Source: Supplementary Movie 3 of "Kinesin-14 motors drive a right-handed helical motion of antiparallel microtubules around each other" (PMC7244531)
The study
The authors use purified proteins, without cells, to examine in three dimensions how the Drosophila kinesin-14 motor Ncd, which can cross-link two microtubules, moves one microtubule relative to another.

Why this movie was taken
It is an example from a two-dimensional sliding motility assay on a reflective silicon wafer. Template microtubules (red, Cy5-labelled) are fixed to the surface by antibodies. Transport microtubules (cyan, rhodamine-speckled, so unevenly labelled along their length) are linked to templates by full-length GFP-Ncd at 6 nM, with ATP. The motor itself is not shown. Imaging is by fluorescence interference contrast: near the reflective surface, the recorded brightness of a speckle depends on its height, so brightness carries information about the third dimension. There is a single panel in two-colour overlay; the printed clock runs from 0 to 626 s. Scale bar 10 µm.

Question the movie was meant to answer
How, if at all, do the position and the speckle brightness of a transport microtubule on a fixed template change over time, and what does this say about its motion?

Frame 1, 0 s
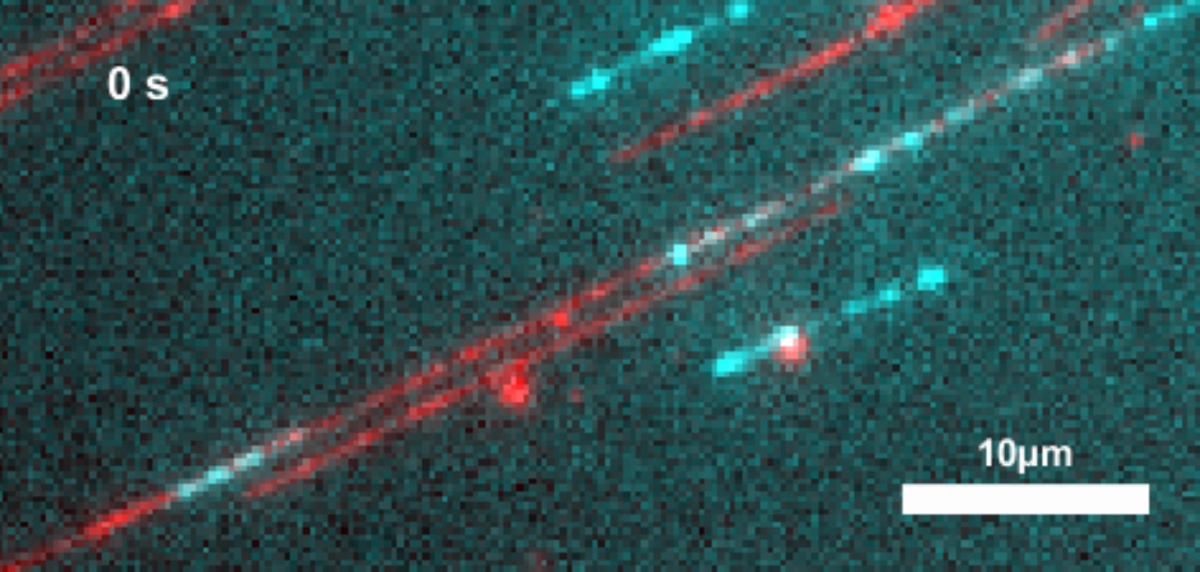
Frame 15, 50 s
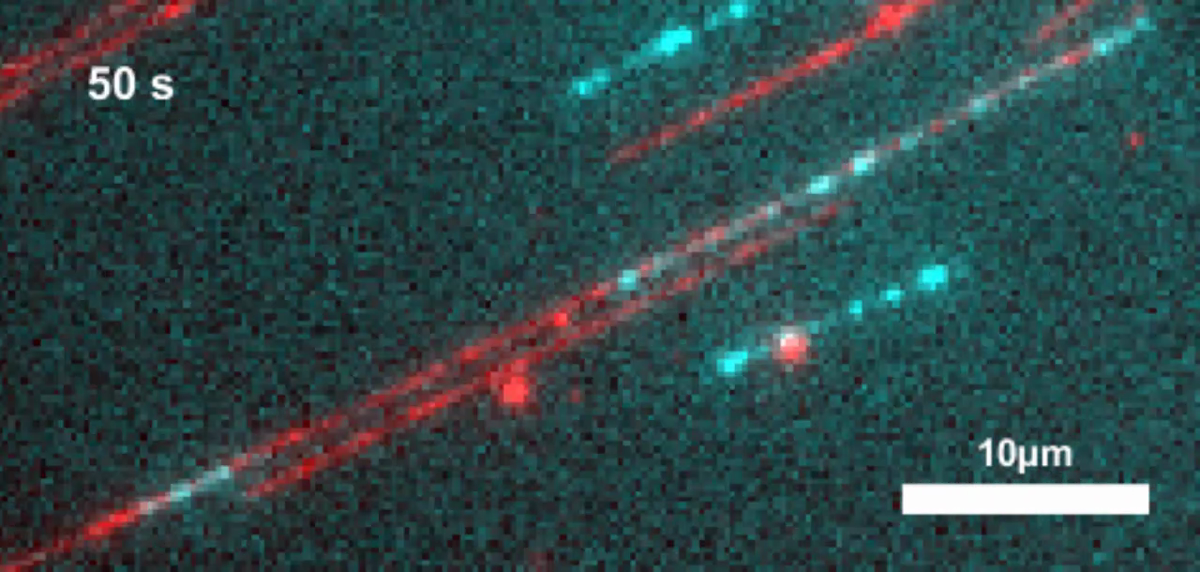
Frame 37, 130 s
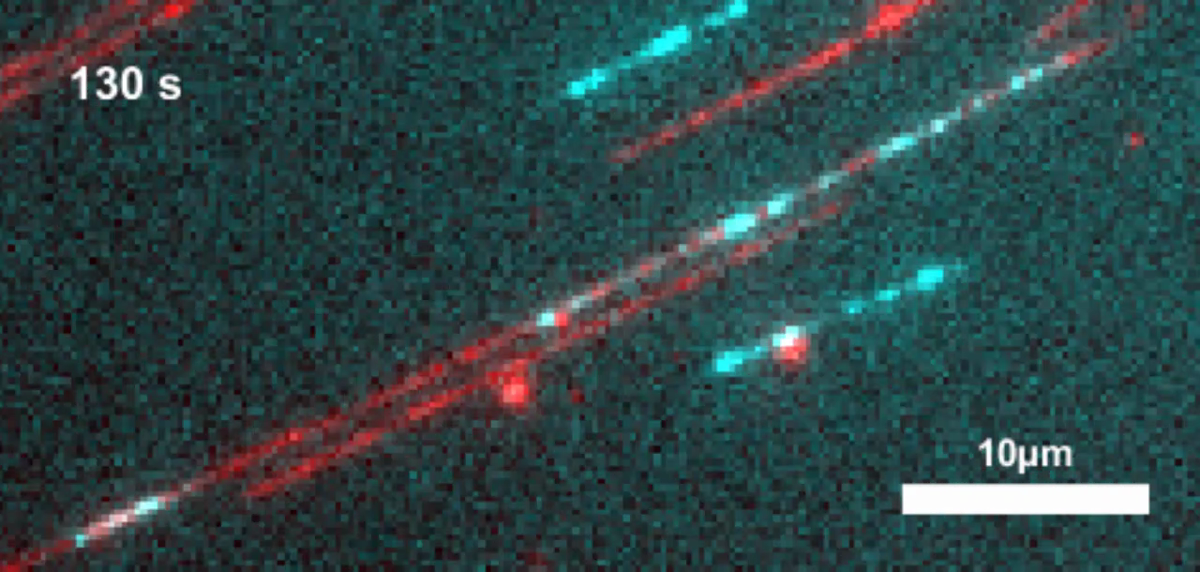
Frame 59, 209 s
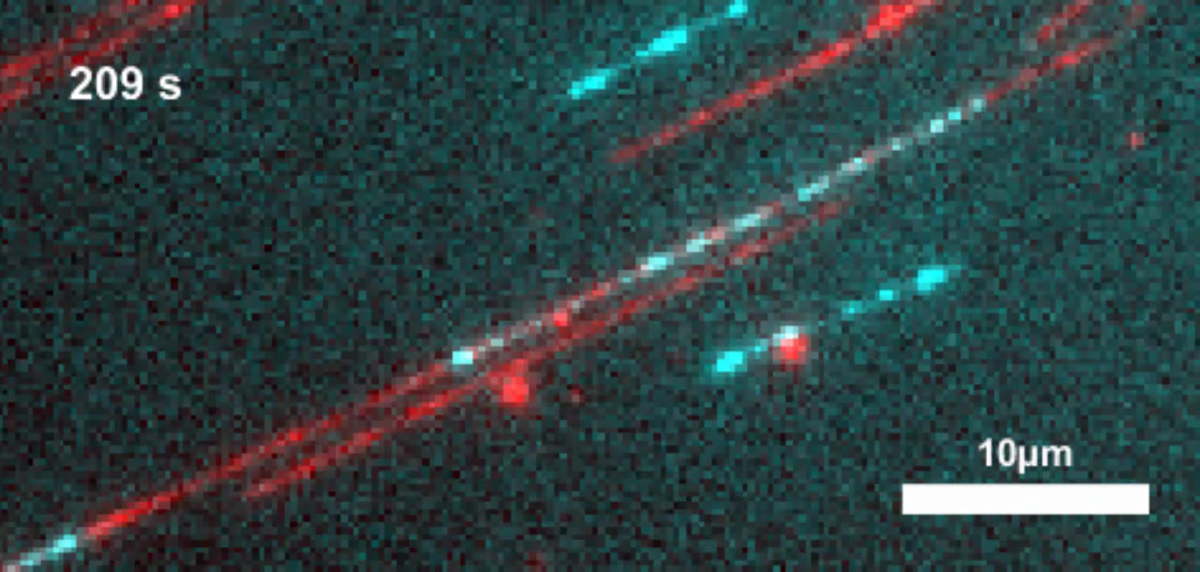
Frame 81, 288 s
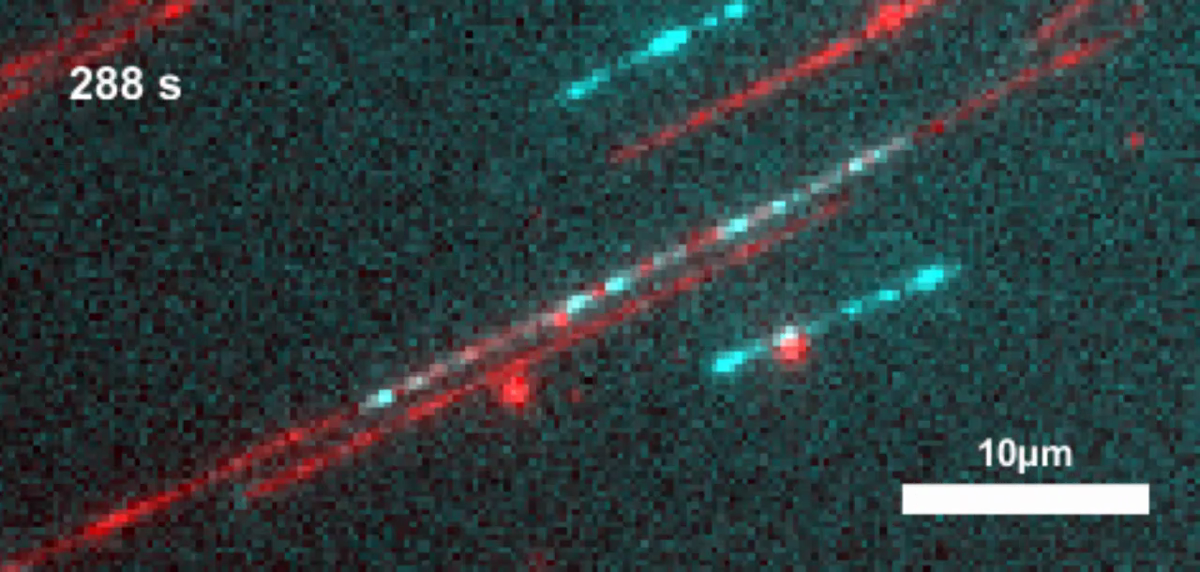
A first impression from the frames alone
The rolling pitch seems to shorten by about a fifth while sliding speed stays constant. Seen (peak times in the notes): the inner pair's trailing speckle recurs about every 20 s at 4-126 s, about 17-18 s at 126-439 s and about 16 s at 439-615 s. Sliding stays at 45-50 nm/s, so travel per cycle falls from about 0.95 µm to about 0.77 µm. This conflicts with the notes' constant pitch of about 0.8 µm and suggests that sideways and forward motion are not rigidly coupled. Inference: the main drop follows the point when the overhanging trailing end is drawn onto the template (about 95-100 s). The overhang, or a surface contact there, may have resisted rotation more than translation. Alternatives are slow accumulation of Ncd changing the torque, or template segments with different protofilament supertwist adding to or subtracting from the motor's own pitch. The 3.6 s frame interval and hand-picked peaks limit precision, but the drift builds up over about 35 cycles, so it is larger than the error of a single peak.

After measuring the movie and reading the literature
Sliding microtubule starts rolling faster without changing speed
In the one long microtubule that could be measured, pulled along another by the motor Ncd, rolling sped up by about a fifth while forward speed barely changed, at about the moment its overhanging tail reached the track; the cause is untested.

Ncd both slides a microtubule along its partner and rolls it about its own axis. Near a reflective wafer each roll makes an off-centre speckle brighten and dim, so brightness gives rotation and position gives translation. The first reader thought travel per roll shortened by a fifth while speed held. 

The cause cannot be tested here: Ncd is not imaged, and only one microtubule (1 of 1) could be measured. The change itself holds. I followed ten speckle regions through 175 frames. Joint fits give 0.995 µm per turn in the first 94 s, 0.826-0.833 from 97 to 446 s, then 0.758 and 0.803. Nine of ten speckles agree early, the lead speckle does not, and ten of ten agree at 97-248 s. Constant-pitch simulations do not reach the early value. Sliding is steady to about 2% over long windows, with more scatter in short ones. 

Near 97 s (94-108) a step fits better than a chirp, an exponential or one pitch. Over the whole movie, however, a smooth drift slightly beats a single break; steps win only with two, the second near 428 s. The 68 s refocus is too early and cannot alter frequency. 

The tail, initially projecting about 4 µm past the template, reached its end at 85-107 s. This timing agrees with the first reader's idea that the overhang braked rolling. Against it: one post hoc coincidence, a poorer fit when the brake scales with overhang length, viscous drag far too small by my estimate, and a second change with no overhang. Motor density is an equal rival: between 2.4 and 6 nM Ncd the paper finds higher rotation frequency and shorter pitch at unchanged speed, and its authors invoke accumulation. A short neighbouring microtubule hints at the same early slowness, which would favour a shared cause, but its fits are too poor to use. Smooth filling fits less well than a step, though patchy density could mimic one. 

The paper gives this event one pitch, about 0.8 µm, in Fig. 4c. Its trace covers about 26 of 30 µm and seems to begin near 65-70 s, so most of the slow phase appears to be left out. I found no mention of a within-run change. The same group reported microtubules switching between steady pitches on dynein and proposed local motor density. This is a new case of that behaviour; what is added is Ncd sliding, near-constant speed and the coincidence with a template end. Movies 1 and 2 cannot test it.

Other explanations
1. Ncd density in the overlap rose or is patchy (about 40%). FOR: between 2.4 and 6 nM Ncd the paper shows shorter pitch (p=0.0235), higher rotation frequency (p=0.0235) and unchanged velocity (p=0.82), the same signature; authors name motor accumulation over time as a cause of variation; the weak short-microtubule trend points the same way. AGAINST: smooth filling fits less well than a step (0.443 vs 0.479), and pitch is then flat for about 300 s. Ncd not imaged, so untested. 
2. Template segments of different lattice (about 15%, overlaps with 1). FOR: break 2 (421-443 s) is near the time the tail passes a dim-to-bright step in template red at about 35 µm (416-433 s). AGAINST: post hoc, red is uneven elsewhere, and pitch held at 0.83 while the share of overlap beyond 35 µm fell to zero. An 8 µm supertwist would shift a 0.83 µm pitch by only about 0.1 µm (inference). Untested. 
3. Refocus, bleaching or brightness artefact (about 3%): refocus precedes the break by about 30 s; null simulation, static controls and speckle agreement argue against it. 
4. Miscounted peaks or a pixel-crossing beat (about 2%): excluded by joint phase fits; a 0.23 µm pixel at constant speed cannot change frequency at 97 s.

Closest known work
Nearest, opened at passages: PMC4569553 (Mitra 2015). Same speckle-FLIC method; microtubules gliding on cytoplasmic dynein held one pitch, then switched to another, and local motor density was proposed. Left as new: the switch in Ncd-driven sliding on a template, at nearly constant speed, coinciding with the tail reaching a template end, in one microtubule. 
PMC7244531 (source, opened): pitch depends on Ncd concentration across microtubules, with frequency but not speed differing between 2.4 and 6 nM; here the change is within one run. 
PMC10987665 (opened at passages): KIF11; forward and sideways stepping not strictly coupled, shown by lowering ATP. Different motor and short orbiting cargo microtubules. 
PMC9767927 and PMC5992172: seen in search results only, not opened. 
Six searches of PMC titles and abstracts showed no paper on a template end or overhang changing rotational pitch; this is a limited search.

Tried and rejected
For break 1: one constant pitch (R2 0.258), chirp (0.376), pitch linear in overhang length (0.425) and exponential relaxation (0.443) all fit worse than a step. Whole-movie single break (0.323) did not beat a smooth quadratic (0.332), so two breaks were needed (0.456). The short second microtubule as a control for a chamber-wide change failed: R2 at most 0.3. Refocus, bleaching and pixel beat rejected. Tail-only pitch before 76 s too noisy to use. The link of break 2 to the 35 µm brightness step is kept only as a weak lead.

